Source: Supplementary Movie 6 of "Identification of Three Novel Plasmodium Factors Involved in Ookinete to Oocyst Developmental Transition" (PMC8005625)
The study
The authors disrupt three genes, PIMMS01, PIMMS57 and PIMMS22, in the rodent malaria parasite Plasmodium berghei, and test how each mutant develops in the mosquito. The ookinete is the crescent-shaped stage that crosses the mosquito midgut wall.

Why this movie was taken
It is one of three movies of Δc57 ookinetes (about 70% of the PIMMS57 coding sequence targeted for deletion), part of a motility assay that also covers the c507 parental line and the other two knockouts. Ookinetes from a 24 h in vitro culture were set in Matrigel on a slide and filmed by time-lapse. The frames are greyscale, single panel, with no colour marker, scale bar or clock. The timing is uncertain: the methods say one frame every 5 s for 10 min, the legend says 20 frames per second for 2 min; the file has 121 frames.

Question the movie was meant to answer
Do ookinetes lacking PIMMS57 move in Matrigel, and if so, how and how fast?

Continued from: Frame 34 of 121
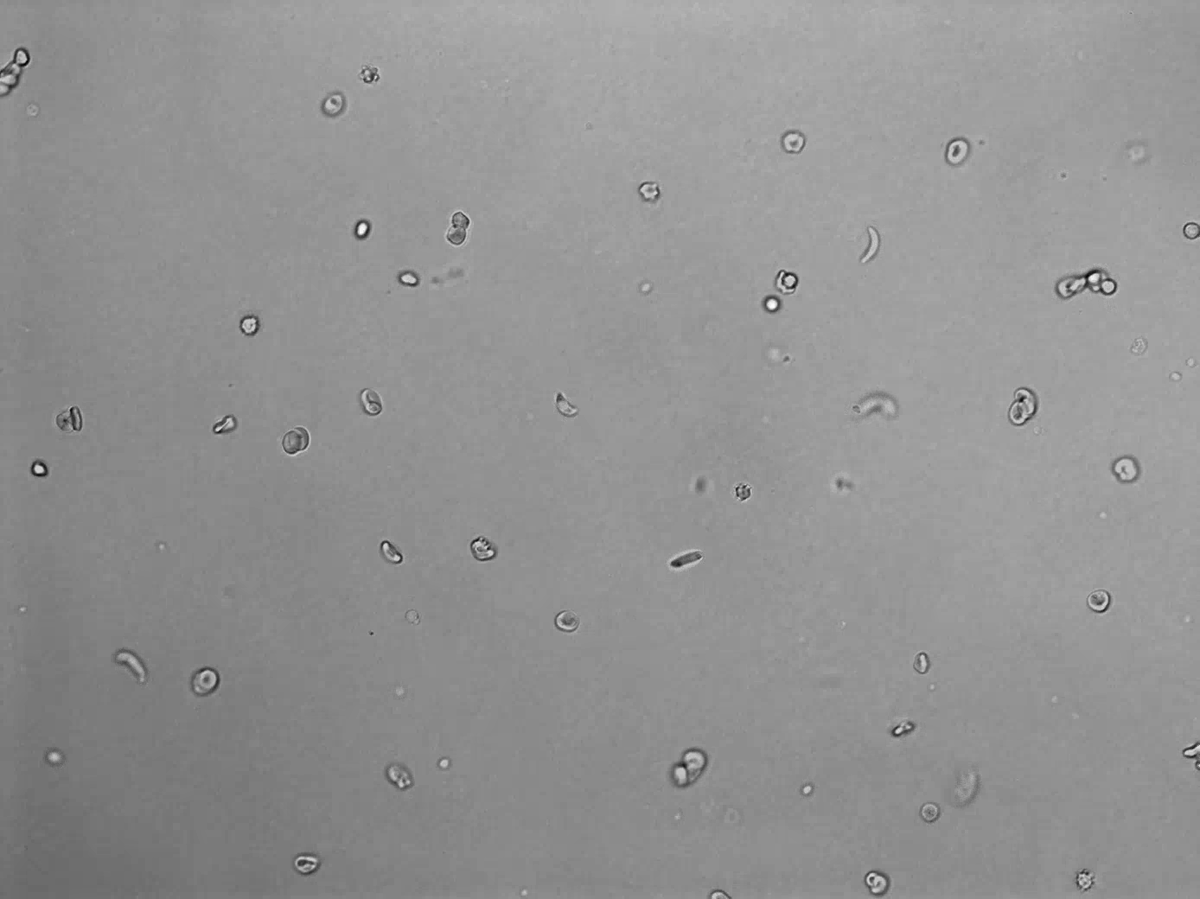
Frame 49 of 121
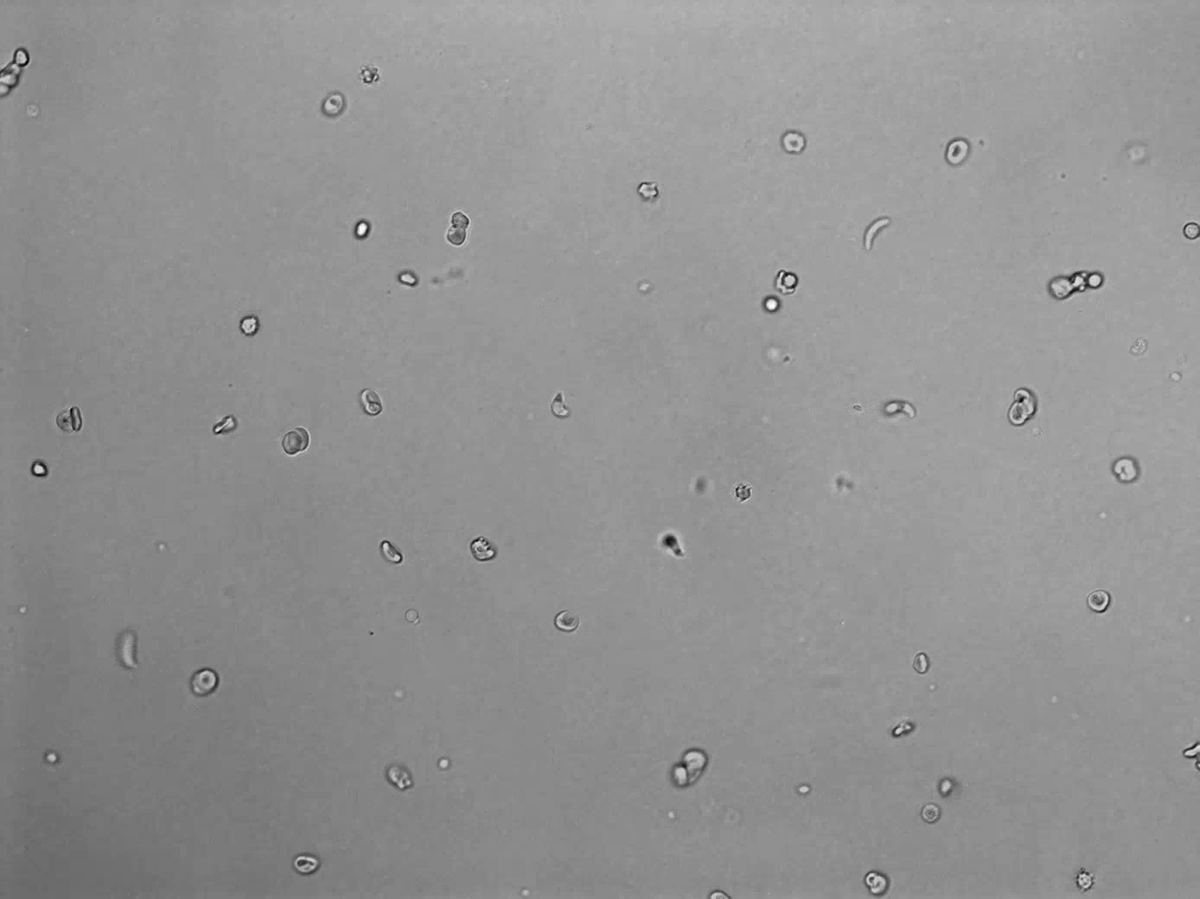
The presumed Δc57 motor is coupling rotation to travel. The flatter ookinete's bow flattens, reverses, flattens again and begins to return, as if a rigid crescent had made most of one turn. Meanwhile it sharpens back into focus and leaves the fixed particle behind, gaining roughly 5 µm scaled against the red cells. This strengthens the case for corkscrew gliding, probably with adhesins pulled along a helical track. If frames are 5 s apart, a full turn would take about 90–95 s, at near 4 µm/min in the plane; published wild-type helices take 1.6 ± 0.4 min [PMC4286792]. It ends foreshortened, so some travel may be in depth.

The glider near the two rounded cells creeps about 3–4 µm, with its curvature reversing late. The crescent beside the oval blood cell also reverses its bow and advances about 4 µm, confirming its switch to travel.

The dark-tipped rod arches, then tips nearly on end; its dark spot may be pigment seen end-on or defocus. The blurred lower parasite also shifts and foreshortens into focus. The teardrop keeps turning on its fixed end, shortening at nearly even intervals of about 65 s. Such regularity points to a working motor that rolls the cell while one end is held.

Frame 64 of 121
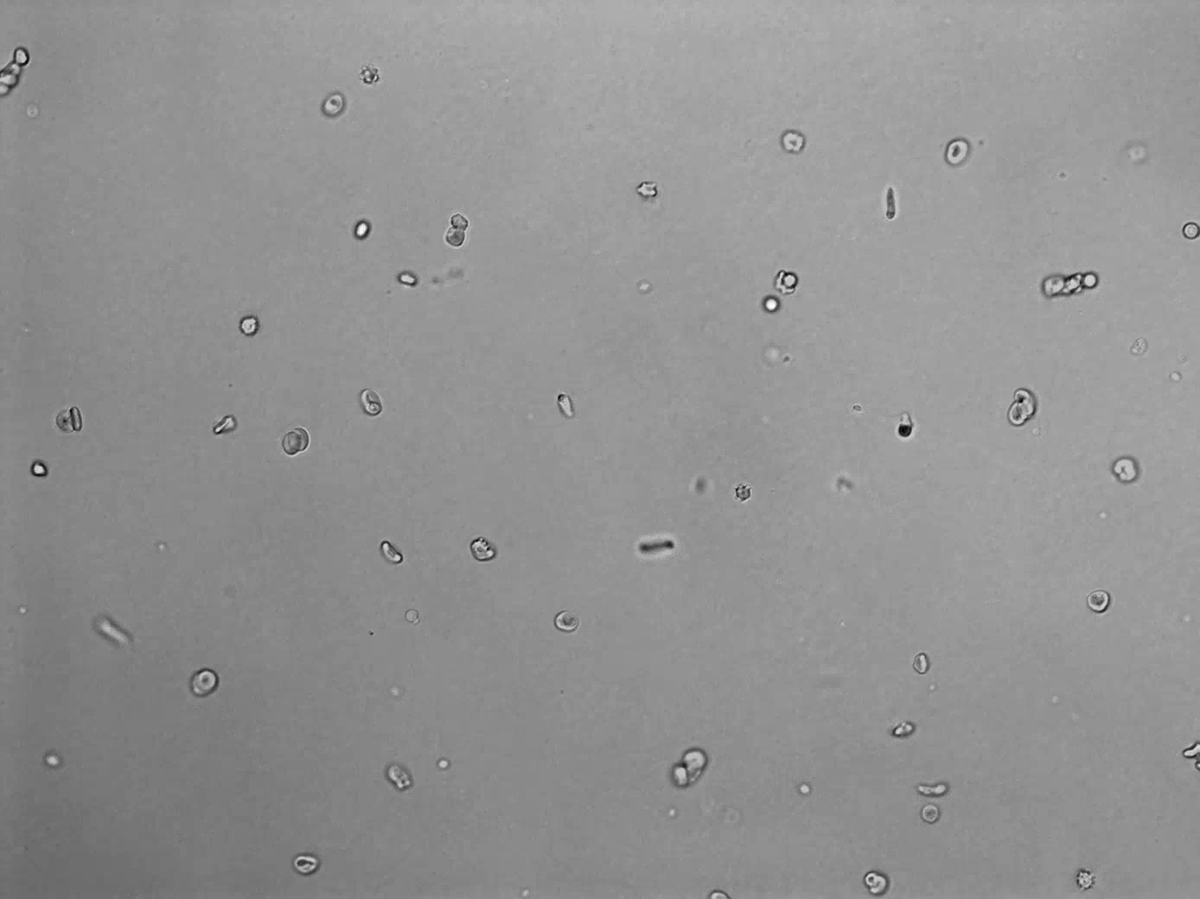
The presumed Δc57 gliders now steer through the focal plane as well as along it, as expected of a helical path in a three-dimensional gel. The flatter ookinete hooks its leading end sideways, and that end turns from pale to dark while the rear stays pale. Since unlabelled contrast reverses on either side of focus, the front has probably crossed it. The dark, end-on front then holds its place while the pale tail steadily shortens toward it, so the body is probably sliding forward along the optical axis; a stalled, tilted cell would keep its length.

The glider near the two rounded cells rolls straight with little gain, then makes the same manoeuvre: its front hooks and darkens, its rear follows through the bend, and it emerges dark on a new heading, travelling 7–8 µm in all, mostly late. Such bursts fit grip that engages intermittently.

The dark-tipped rod lies back down from its on-end pose and begins to slide. Because the flatter cell darkens at its tip only on tilting, that spot is more likely end-on optics than pigment.

The crescent beside the oval blood cell reverses its bow, turns and gains about 6 µm. The lower parasite extends into a sharp crescent, while the teardrop still turns in place.

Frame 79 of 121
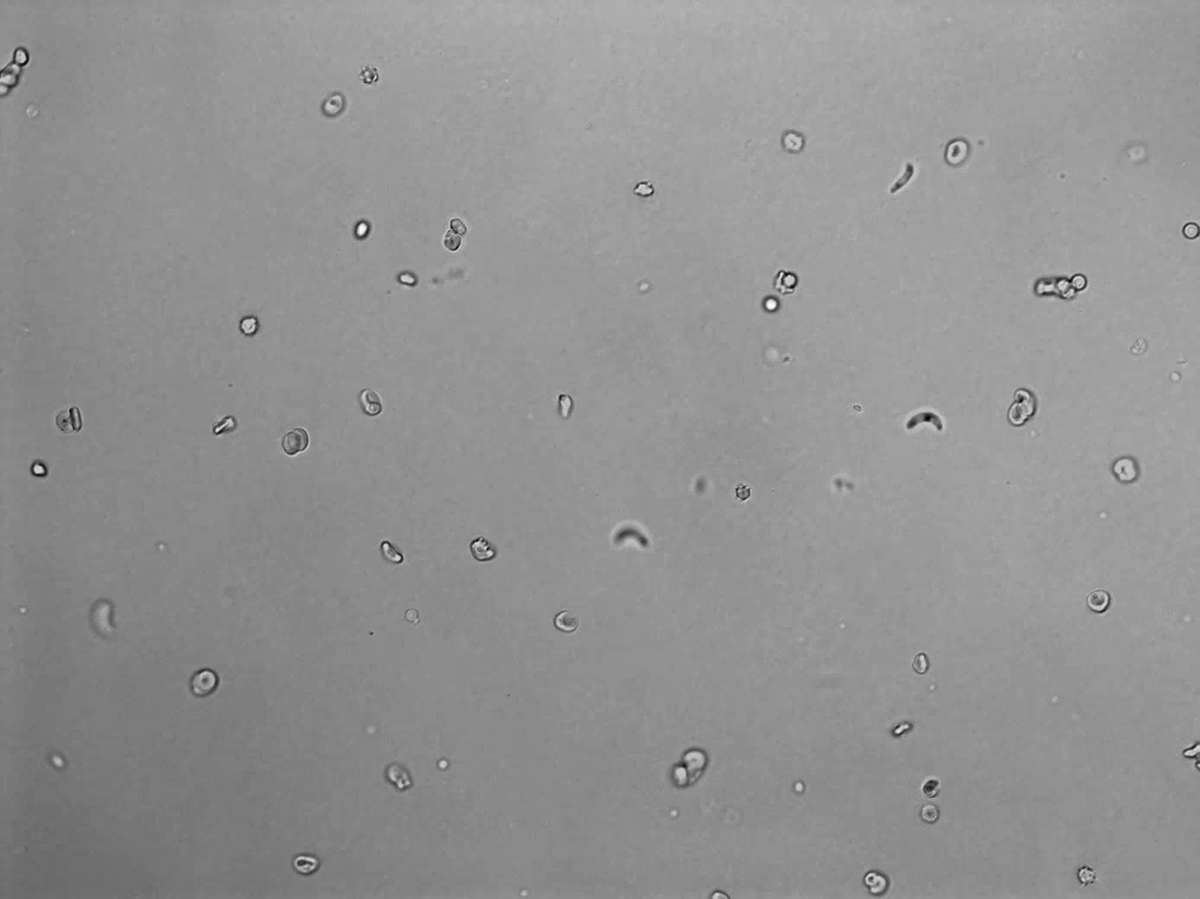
The presumed Δc57 ookinetes keep steering and rolling, and reversal of the bow now accompanies forward travel in two parasites at once. The one gliding toward an oval blood cell arcs round to a new heading, straightens, then begins to bow the other way as it gains about 7 µm, roughly 5–6 µm/min if frames are 5 s apart. A second, slightly out of focus, goes from rod to crescent, flattens and arches oppositely over about 6 µm. Each has probably made about half a roll.

The flatter ookinete completes its passage along the optical axis. A dark front emerges beside the end-on spot and lengthens in a new direction while the pale tail shrinks away into it, until the whole cell lies back in the plane as a full crescent. Rear vanishing as front appears is what a body sliding through a steep bend would show, and a cell swinging about a gripped end would not. Its whole body is now dark, so it has probably crossed the focal plane. A dark spot persists mid-body when it lies flat, so pigment may contribute to the darkening after all.

The sharp lower crescent hooks its front and tips on end, while the teardrop shrinks and re-extends in place.

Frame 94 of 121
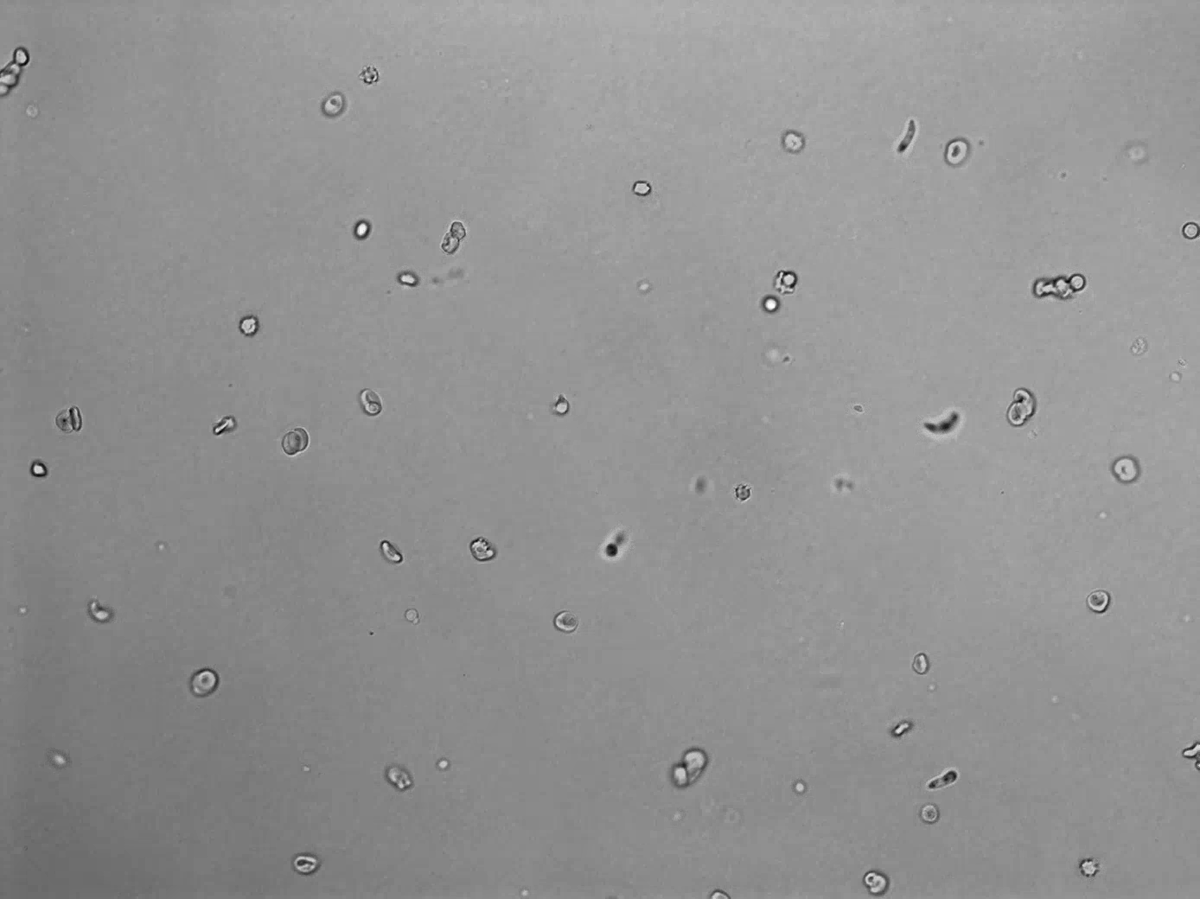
The presumed Δc57 motor couples a full roll to sustained travel in the parasite gliding past the oval blood cell. Its bow faces one way, straightens, reverses, straightens and begins to return, while it advances about 9 µm, roughly a body length. If frames are 5 s apart, that is near 7 µm/min and one turn in about 80 s, close to the flatter cell's earlier turn and within the range published for wild-type helices [PMC4286792]. Similar timing in two cells supports corkscrew gliding.

The flatter ookinete gains about 5 µm as its bow reverses. The out-of-focus parasite now foreshortens: its front turns end-on as a dark disc, and its tail shortens toward that disc without changing direction, repeating the flatter cell's manoeuvre of gliding along the optical axis. The lower crescent lies back down as a rod and shifts slightly.

The teardrop again rounds up in place, repeating its cycle about the same fixed end, now slower at about 95 s. Some crenated blood cells also change profile without travelling, but gradually and without a repeating cycle, so the regular turning is still best explained by a motor rolling a cell held at one end.

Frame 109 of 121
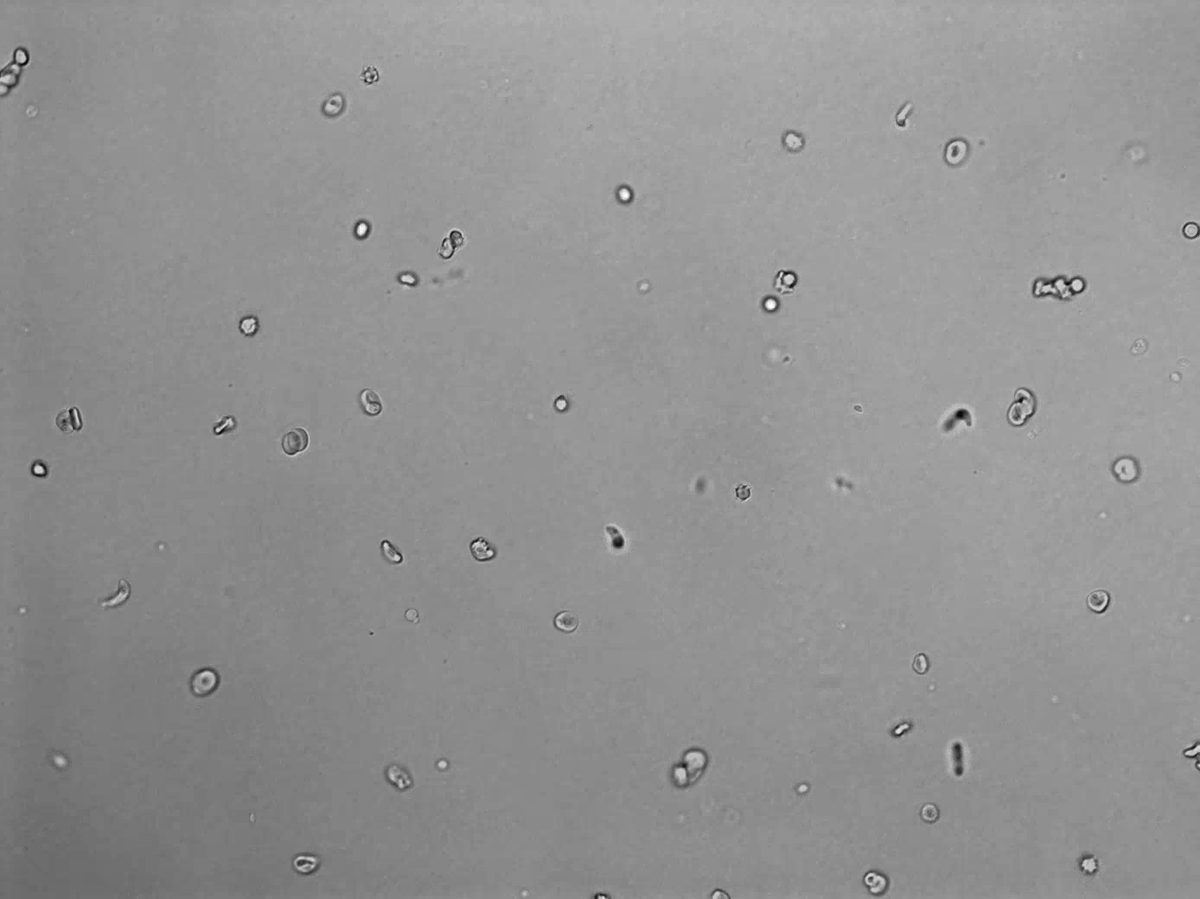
The presumed Δc57 ookinetes are still gliding and turning, and at least two follow curved paths. The lower parasite bows into a crescent, swings its axis through more than 45° and straightens on a new heading; both ends advance roughly 7 µm, so it travels rather than pivots. The crescent first seen beside an oval blood cell, which had foreshortened to a small curled body, unfolds into a clear crescent, turns back on itself and shifts about 5 µm.

The out-of-focus parasite completes its glide along the optical axis. It shrinks to one dark spot as its rear vanishes, then a sharper front emerges on the other side. The flatter ookinete also darkens where its front hooks over, as expected of a body part seen end-on. The glider past the oval blood cell foreshortens too, after about 5 µm, and its body turns from dark to pale, so it has probably crossed the focal plane again.

One blood cell rounds up and drifts nearly 5 µm while its neighbours stay put, so displacement alone does not prove motor activity; axial travel with rolling is better evidence.

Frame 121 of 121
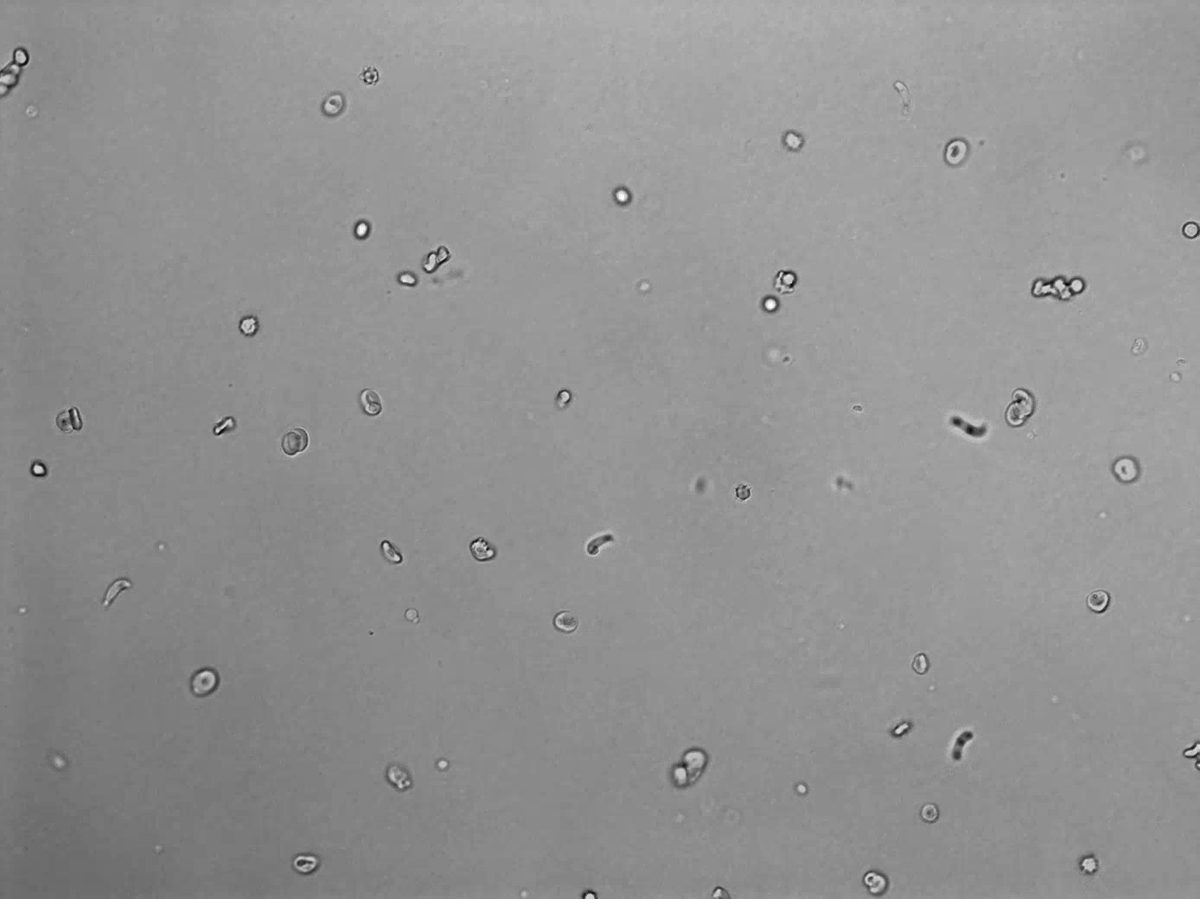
The presumed Δc57 ookinetes keep gliding to the end, with their bodies following the leading tip around bends. The parasite that had shrunk to a dark spot lays out into a full crescent; its front sweeps around and down, and its tail shifts after it by about 2 µm. The flatter ookinete likewise threads through its hook, its front gaining about 4 µm as its rear follows and its bow begins to reverse. A rigid corkscrew-shaped cell advancing along its own helical track would thread bends in this way.

The lower parasite advances 3–4 µm while bowing and turning. The one past the oval blood cell extends, gains about 5 µm and fades from focus, probably changing depth. The crescent that began beside the other oval blood cell reverses its bow almost in place, so rolling still need not yield travel. A joined pair of blood cells drifts as far as the gliders without any such rolling, so displacement by itself remains weak evidence.

Thus adhesin traction and steering probably survive without PIMMS57, if the genotype is right. Normal speed cannot be judged from this movie without a calibrated parental comparison and certain timing, and handedness stays unread.

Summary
Ookinetes glide by pulling secreted adhesins rearward with an actin–myosin motor, as known from other work. The presumed Δc57 ookinetes show motion consistent with this. Times assume 5 s per frame. By frame 8 (35 s), two crescents advance tip-first among blood cells that mostly hold still. Their bows flatten and then reverse, in one by frame 20 (95 s) and in the other by frame 34 (165 s), as if rigid crescents were rolling, and their paths over the movie are wavy, as a corkscrew seen from the side would be. Later full rolls take about 80–95 s in these two and 130–140 s in two slower cells; wild-type helices take 1.6 ± 0.4 min [PMC4286792]. The crescent beside an oval blood cell and the dark-tipped rod first turn with little gain, then travel. From about frame 55 (270 s), parasites hook their front ends through the focal plane, and the rear vanishes as the front emerges beyond. At frame 121 (600 s), bodies are still following their leading tips around bends. One teardrop-shaped parasite turns on a fixed end throughout.

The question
The movie answers partly. Yes, these presumed Δc57 ookinetes move: five travel through the gel by axial gliding with rolling and turning, best seen across frames 1, 8, 34, 79 and 121, and a sixth rotates in place. Scaled by eye to red cells, the two that travel furthest end roughly 43–47 µm from their starts, a net 4–5 µm/min over 10 min, along in-plane paths of about 50–57 µm, with bursts near 10 µm/min. Published wild-type ookinetes tracked in three dimensions move at 10.5 ± 2.3 µm/min [PMC4286792]; flat tracks miss travel in depth, so the numbers are not directly comparable. In the one parental movie compared, the longest of four tracks is about 50 µm in the plane, if magnification is equal, so no gross loss of speed is evident. If the movie lasted 2 min, net speed would exceed 20 µm/min, implausibly fast, and the same assay elsewhere uses one frame every 5 s for 10 min [PMC5520436]. Whether average speed is normal, what fraction of cells move, and corkscrew handedness remain unanswered without more cells, calibration and confirmed genotype.

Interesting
Rolling and travel vary separately. The dark-tipped rod makes three turns of about 140 s each, yet its in-plane advance per turn grows from about 3 to 6 to 8 µm, and the teardrop makes at least six turns of roughly 65–100 s without leaving its site. Stationary rotation has been described in ookinetes before [PMC4286792], and another movie labelled Δc57 shows a similar cell. Slipping or locked adhesion at one end could explain it. I am fairly confident of the decoupling, less of the cause, since tilt hides some travel. Three-dimensional tracking in gels of different stiffness, with parental and CTRP-deficient parasites, would test it.

Ookinetes pass steep bends with the rear following the front. A rigid corkscrew sliding along its own helical track would do this, and so would a body that flexes, which could help it squeeze between midgut cells. The threading is clear; flexing is a low-confidence guess. Fast volumetric imaging with labelled membrane or microtubules would distinguish them.

The cell cluster unfolds into a chain, and its centre shifts roughly 12 µm by frame 79 and then stops; a crenated blood cell and a joined pair also drift, mostly after frame 79. A hidden parasite could pull the cluster, but gel relaxation or local flow is equally possible. The movement is clear, the cause is not. Fluorescent parasites, embedded beads and a parasite-free control would test this.

